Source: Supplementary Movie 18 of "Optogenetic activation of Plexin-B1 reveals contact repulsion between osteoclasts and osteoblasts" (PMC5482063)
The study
The authors built optoPlexin, the intracellular part of the receptor Plexin-B1 fused to the plant photoreceptor Cry2 and a fluorescent protein. With a membrane-anchored partner (CIB-CAAX), blue light is meant to bring it to the plasma membrane and cluster it. They illuminate small areas of MC3T3-E1 cells, a mouse osteoblast-like line, and follow the cells.

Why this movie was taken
It tests a mutant, optoPlexin-YF, carrying mutations designed to abolish regulation of Plexin-B1 by ErbB2 (PLC-γ association). Left: DIC. Right: the same cell, apparently TIRF fluorescence of the optoPlexin-YF (probably mCherry-tagged) in false colour, scale 1.0 to 8.0, warmer meaning more signal near the coverslip. The magenta circle marks the illuminated region (about 5 µm; 440 nm, 50 ms pulses every 10 s in the general protocol). The clock (min:s) runs from -02:20 to 09:30, about 10 s per frame; zero is presumably the start of illumination. The scale bar is probably 10 µm, not stated for this movie.

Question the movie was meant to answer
Does local illumination of a cell carrying this mutant affect its shape, and if so where and when?

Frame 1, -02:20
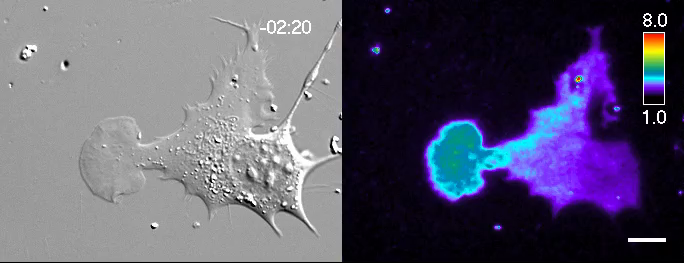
The cell is an MC3T3-E1 osteoblast-like cell carrying optoPlexin-YF, still unstimulated at this point. In osteoblasts, Plexin-B1 normally receives Sema4D, a signal produced by osteoclasts. ErbB2 activity leads to phosphorylation of tyrosines on its intracellular part, creating docking sites for PLC-γ, which other work found to be required for RhoA activation through PDZ-RhoGEF (PMC4138210), and so for actomyosin contraction. Plexin-B1 also carries a GAP domain acting on Rap/R-Ras-type GTPases, which affects adhesion. The YF mutant should lose the ErbB2/PLC-γ branch, so local clustering asks whether the remaining outputs can still reshape the cell.

The cell is well spread and strongly polarised. A thin, organelle-poor lamella fans out at the end of a narrow neck, while the nucleus and the vesicle-rich thick cytoplasm sit at the opposite end. The margins of the body are scalloped between pointed attachments, suggesting tension pulling against discrete adhesions, and a second, spiky-edged arm extends from the body. OptoPlexin-YF signal is already highest in the fan and lowest beneath the nucleus. Because TIRF reads only the coverslip side, this could reflect closer membrane contact, light-independent recruitment or earlier light exposure; one frame cannot separate these. The fan's rim is smooth and rounded, but whether it is advancing or stable is not yet known.

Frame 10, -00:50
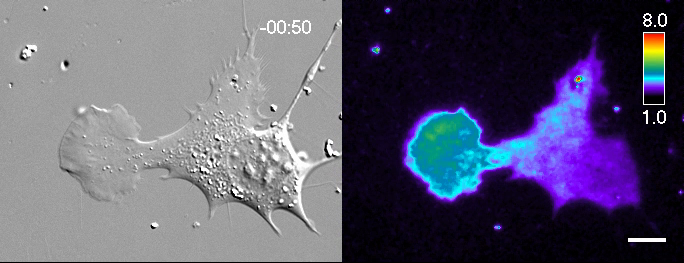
Before any stimulus, the fan proves to be an actively protruding lamellipodium, which settles the earlier question about its rim. Its outer edge advances steadily, about 5 µm in 90 s if the scale bar is 10 µm, and it also spreads about 3 µm sideways toward the second arm. The nucleus and the attachments around the body barely move. Probably Rac- and Arp2/3-driven actin assembly pushes the membrane forward. Small folds that rise and shift along the margin look like ruffles, where the edge lifts before adhering.

The second arm, meanwhile, is retracting: its contact with the glass shortens by about 5 µm from the tip, and its outer side draws in by 1–2 µm, leaving a fringe of fine spikes that are probably retraction fibres. The cell is therefore already exchanging one protrusion for another without light, perhaps because the two compete for actin or membrane.

Vesicles stream through the neck into the once organelle-poor fan, so cytoplasm is following the front. Low-signal patches appear at the neck side, probably where organelles displace optoPlexin-YF or membrane sits farther from the coverslip. Signal rises modestly toward the advancing side, which closer contact could explain as well as recruitment. Any light response must be judged against this ongoing advance and retraction.

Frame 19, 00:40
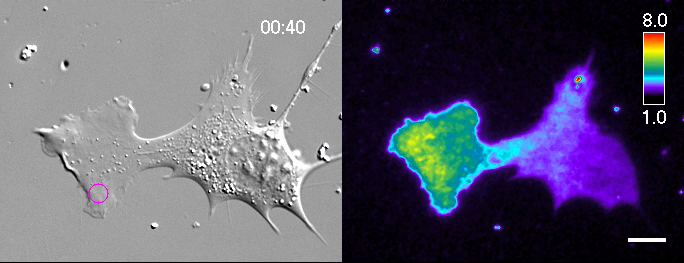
The lamellipodium breaks up into separate lobes before the light arrives, so this reshaping is spontaneous. By -00:20 the rounded fan has become roughly triangular: the outer tip and the lobe that will be illuminated push out while the margin between them lags. Actin assembly is probably becoming concentrated at the lobes.

Once illumination starts in the lower lobe at 00:00, optoPlexin-YF rises within 10–20 s and is clearly higher across the fan by 00:40, including the target, though strongest along the outer side. Activated Cry2 probably diffuses before CIB-CAAX captures it, and scattered light may contribute. Closer membrane contact could add to this, but the timing favours recruitment. Signal beneath the cell body stays practically unchanged, so the rise is confined to the fan.

At 00:20 the outer edge of the lit lobe folds up, and by 00:40 a sharp, thick ridge runs from it along the lagging margin to the outer tip, probably a ruffle folding back. Its closeness to light onset is suggestive, but similar folds ran along other margins before the light. The lobe's end keeps protruding, gaining about 2 µm after 00:00 while it narrows slightly: no local retraction so far. The second arm goes on shortening, by about 3 µm.

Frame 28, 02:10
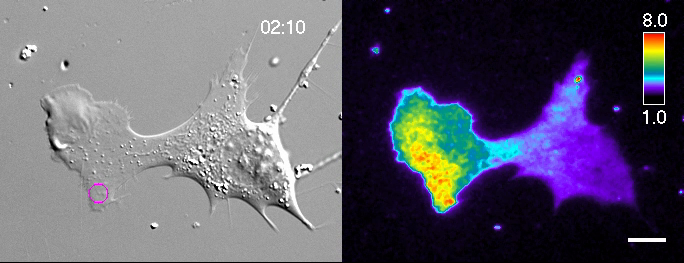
OptoPlexin-YF now accumulates preferentially where the light falls, and the illuminated lobe stops protruding but does not collapse. Signal first peaks along the outer side of the fan around 01:10–01:20, then extends into the lobe by 01:40, with a hot spot at its tip by 02:00. This strengthens the case for local recruitment, with CIB-CAAX probably capturing activated Cry2 nearby and some spreading before or after capture. The patches may be clusters, but uneven membrane contact could look similar. The lobe tip reaches its farthest point around 01:00–01:10, folds up until about 01:30, then flattens roughly 2 µm further back with no renewed lamellipodium. A fine process grows from its neck-side corner, about 5 µm long by 02:10, probably a filopodium. The stall may be a weak receptor effect or an ordinary end to protrusion.

The fan instead protrudes away from the light: from about 01:00 the concave margin between its outer tip and neck-side corner fills in, then bulges about 6–7 µm, while the old outer spike disappears into a ruffling edge. Actin assembly has probably shifted there; pre-light remodelling makes a light effect uncertain. Behind the nucleus, the cell edge draws in by about 1 µm, a thin tail folds back and another process turns beaded, probably through whole-cell tension, without added receptor signal.

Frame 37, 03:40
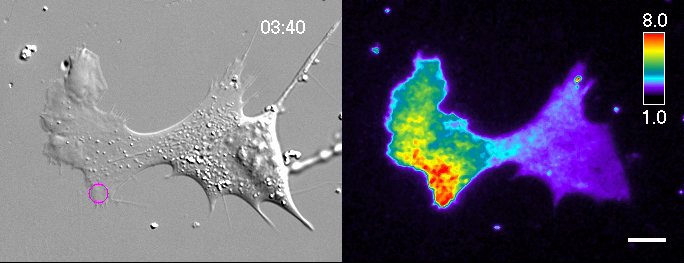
The fan is now polarising away from the light. A tongue of lamellipodium grows about 9 µm (assuming a 10 µm scale bar) from the side opposite the illuminated lobe, folding along its outer edge before flattening, so actin is probably pushing faster than adhesions can anchor it. The neck-side bulge proves transient: part of it withdraws about 3 µm, leaving fine spikes that are probably retraction fibres, and a low-signal patch there suggests membrane lifting.

OptoPlexin-YF concentrates further in the lit lobe, nearing its plateau by 02:40 while the hottest area keeps widening. The new tongue carries much less signal. The lit lobe narrows by about 1 µm, almost entirely on its outer edge, and its tip recedes about another 1 µm, leaving short spikes. The fine process at its neck-side corner lengthens to about 10 µm and swings, as a filopodium would. Beside the lobe the outer margin pushes out about 2 µm, which argues against strong, spreading RhoA contraction. Weak residual signalling or spontaneous competition between lobes could both explain this pattern.

Behind the nucleus, thick swellings run along the beaded process toward the body from about 02:50, so the cell is taking this process back. The rear edge draws in by almost 2 µm and the second arm shortens slightly, both despite low signal.

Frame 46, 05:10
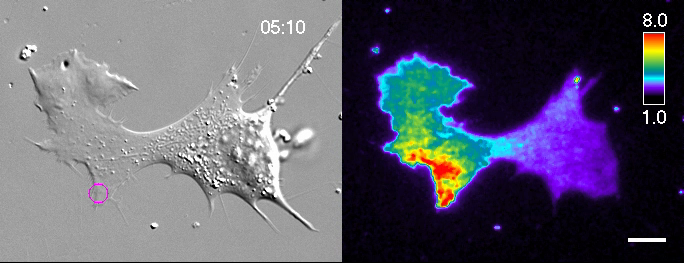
The cell is now spreading its new front sideways as its rear releases. The tongue opposite the lit lobe stops lengthening and fans out, gaining roughly 5–7 µm on each side by 05:10 if the scale bar is 10 µm. A ridge along its leading margin from 04:00 to 05:00 suggests that actin assembly still outpaces anchoring.

The lit lobe keeps the most optoPlexin-YF, with the hottest area largest around 04:10. It becomes slimmer by about 1–1.5 µm because its outer edge draws in toward the light spot, while its neck-side edge and tip stay almost in place, so high receptor signal still does not collapse it. The margin beside it, which had been pushing out, draws in by 1–2 µm and leaves a pointed spike. That weakens my earlier argument against local contraction, although lobes competing for actin or membrane would look similar.

Behind the nucleus, the edge withdraws about 2–4 µm as the beaded process collapses into it. Its swellings travel several micrometres toward the body between 03:40 and 04:30 and then slow, and its thick, raised end, in view from about 03:50, follows. This is probably the recoil of a process that had lost its far attachment, helped by contraction. With little receptor signal there, the front's pull and whole-cell actomyosin tension are likelier causes than local Plexin signalling.

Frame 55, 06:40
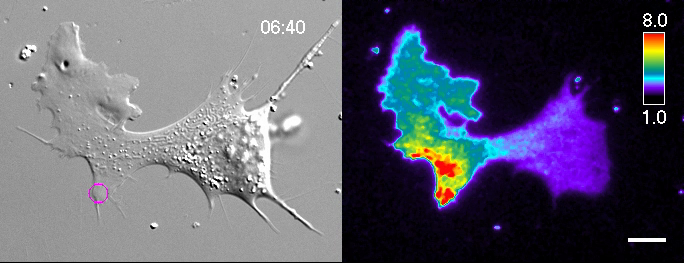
The cell keeps building its new front away from the light, but growth is now concentrated in separate protrusions. The far tip advances about 7 µm, assuming a 10 µm scale bar, while the outer corner beside it pulls back and blunts. On the neck side, the lamellipodium curls over the notch between tongue and neck. A fold appears there in DIC over a pocket of very low optoPlexin-YF signal, so the membrane probably bridges the gap without touching the glass.

The lit lobe still has the highest signal, but its tip has not moved; a fine process, probably a filopodium, grows about 5 µm beyond it from around 05:40. The margin next to it withdraws about 2 µm, stretching a long retraction fibre. Thus any contraction stays modest and its cause remains unclear. Signal falls slightly across the tongue and in the band beside the lobe, while the body's stays steady. This favours dilution into the spreading membrane or looser contact over general bleaching; recruitment has levelled off.

The rear edge creeps forward another 2–3 µm and its raised process shortens, consistent with continued traction from the front.

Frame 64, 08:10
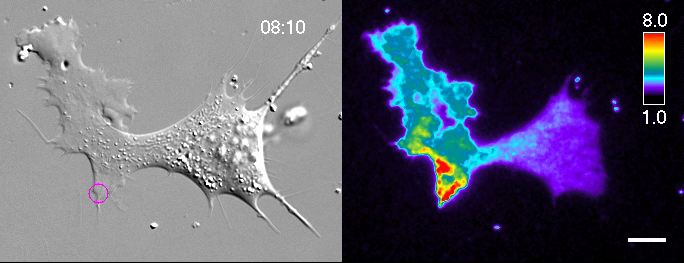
The cell turns its leading edge and sheds the sides of its new front. After a pointed fold at the tip flattens, the tip stops going straight ahead and spreads sideways by roughly 8 µm (if the scale bar is 10 µm). It meets a stray particle around 07:30, which then shifts, so the edge is probably pulling on it. Behind the tip, the outer flank withdraws about 2 µm and the neck-side lobe shrinks slightly, both leaving spikes that look like retraction fibres. The tongue is becoming a stalk as actin assembly probably concentrates at its end.

At the notch, the low-signal pocket shrinks until about 07:40 as optoPlexin-YF spreads beneath the bridging membrane, so some of it probably settles onto the glass. The pocket then begins to lengthen again, so this contact does not hold. Vesicles move into the tongue's base.

The lit lobe hardly changes width, losing under 1 µm, and its tip still holds; the filopodium-like process beyond it swings from side to side. The lobe's brightest zone shrinks, so high receptor signal persists but is now declining. Membrane loss or reduced capture could explain this; general bleaching is less likely because the body's signal does not fall. Since similar withdrawal occurs on low-signal flanks, the earlier thinning need not reflect local Plexin signalling.

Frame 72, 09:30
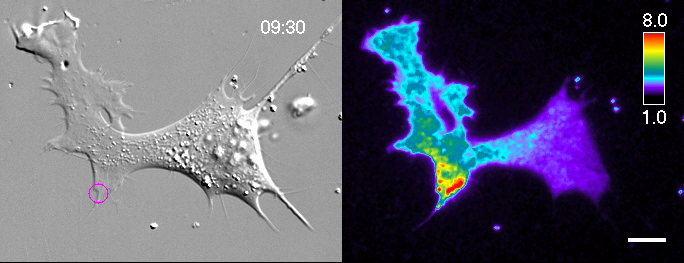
The cell ends the movie still driving its front away from the light, but the edge now folds up faster than it advances. From 08:40 thick ruffles build along the tongue's tip, while its footprint on the glass barely grows, so actin assembly probably outruns adhesion. A brief thin process reaches past the stray particle around 08:40, then withdraws, and the ruffling edge lifts the particle and draws it back over the tip, probably carried by membrane and rearward-moving actin.

The low-signal pocket at the notch lengthens from about 8 to 13 µm into a slit, so the membrane there is probably lifting or bridging again. On the outer flank, the long retraction fibre lets go around 09:00, swings round and folds back beside the margin, leaving a pointed corner; a fibre that recoils like this had been under tension.

In the lit lobe, high optoPlexin-YF signal contracts to a patch along the neck-side edge near the tip. The fine process beyond the tip persists and has swung outward, which fits a filopodium better than a fibre fixed to the glass. The lobe tapers a little at its end but keeps its width elsewhere and does not collapse. Local clustering thus accompanies modest thinning rather than clear retraction, and pre-light remodelling plus similar withdrawal elsewhere prevent attributing either the thinning or the turned front to the mutant.

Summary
Clustered Plexin-B1 can drive RhoA contraction through PDZ-RhoGEF/LARG, for which other work found ErbB2 and PLC-γ docking to be required (PMC4138210), while its GAP domain acts on Rap/R-Ras-type GTPases that affect adhesion. The YF mutant should lack the ErbB2 branch. Before light, this osteoblast-like cell was already protruding a lamellipodium, which broke into lobes by -00:20, while a second arm retracted by several micrometres. From 00:00, optoPlexin-YF rose across the fan within 10–20 s, then concentrated in the lit lobe, nearing a plateau by 02:40. The lobe kept protruding until about 01:00, folded, and settled 2–3 µm behind its farthest point; its middle thinned from about 13 to 9 µm.

The fan bulged away from the light from about 01:00. Between 02:10 and 03:40 this became a tongue, which extended roughly 20 µm in all by 09:30 (assuming a 10 µm bar). The tongue fanned out by 05:10, then turned and shed its flanks, ending with ruffles at its tip after 08:40. Meanwhile the rear edge crept forward about 8 µm and took back a long beaded process, probably through the front's pull and actomyosin tension. High receptor signal persisted in the lobe but shrank to a patch near the tip.

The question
The movie answers partly. It clearly shows recruitment near the light (00:40, 03:40, 06:40) without collapse: the lit lobe stops protruding after about 01:00 and slims gradually, mostly by 05:10 and mainly along its outer edge, then its tip almost holds through 09:30. A strong, rapid local retraction therefore did not occur in this cell. For contrast, in Supplementary Movie 11 (same format, construct not labelled) the lit protrusion withdraws right out of the spot by about 05:20, leaving retraction fibres. Whether light caused the stall, the thinning or the front growing on the opposite side remains unclear. The fan was reshaping before 00:00 and flanks with less signal also withdrew. In Supplementary Movie 19, a cell labelled optoPlexin likewise slims its lit lobe while fronts grow elsewhere, so this pattern alone does not mark the mutant. There is one mutant cell here, with no unlit or Cry2-only cell to compare. Nor does the movie show that the ErbB2 branch was abolished, so the small response cannot be assigned to its loss.

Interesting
1. Signal was already higher in the fan than in the body at -02:20, and the light-induced rise stopped near the neck. The neck may slow exchange, or the lamella may lie closer to the coverslip. The pattern is certain, the cause is not. A co-expressed membrane marker in TIRF and photobleaching across the neck would separate these.

2. The lit lobe keeps its tip and even sends out fine, swinging processes while thinning, with high signal confined near the end by 09:30. Adhesions may hold against weak contraction, or receptor clusters may be trapped there. Confidence is moderate for the pattern, low for either cause. Paxillin and RhoA sensors, with ROCK inhibition, could test it.

3. The tongue grows as the lit lobe thins and the rear advances, much as the fan grew while the second arm retracted before light. Lobes may compete for actin or membrane, or tension may couple front and rear; light could bias this. Confidence is low. Mock illumination, moving the spot between lobes, and tension probes or Rac inhibition would help.

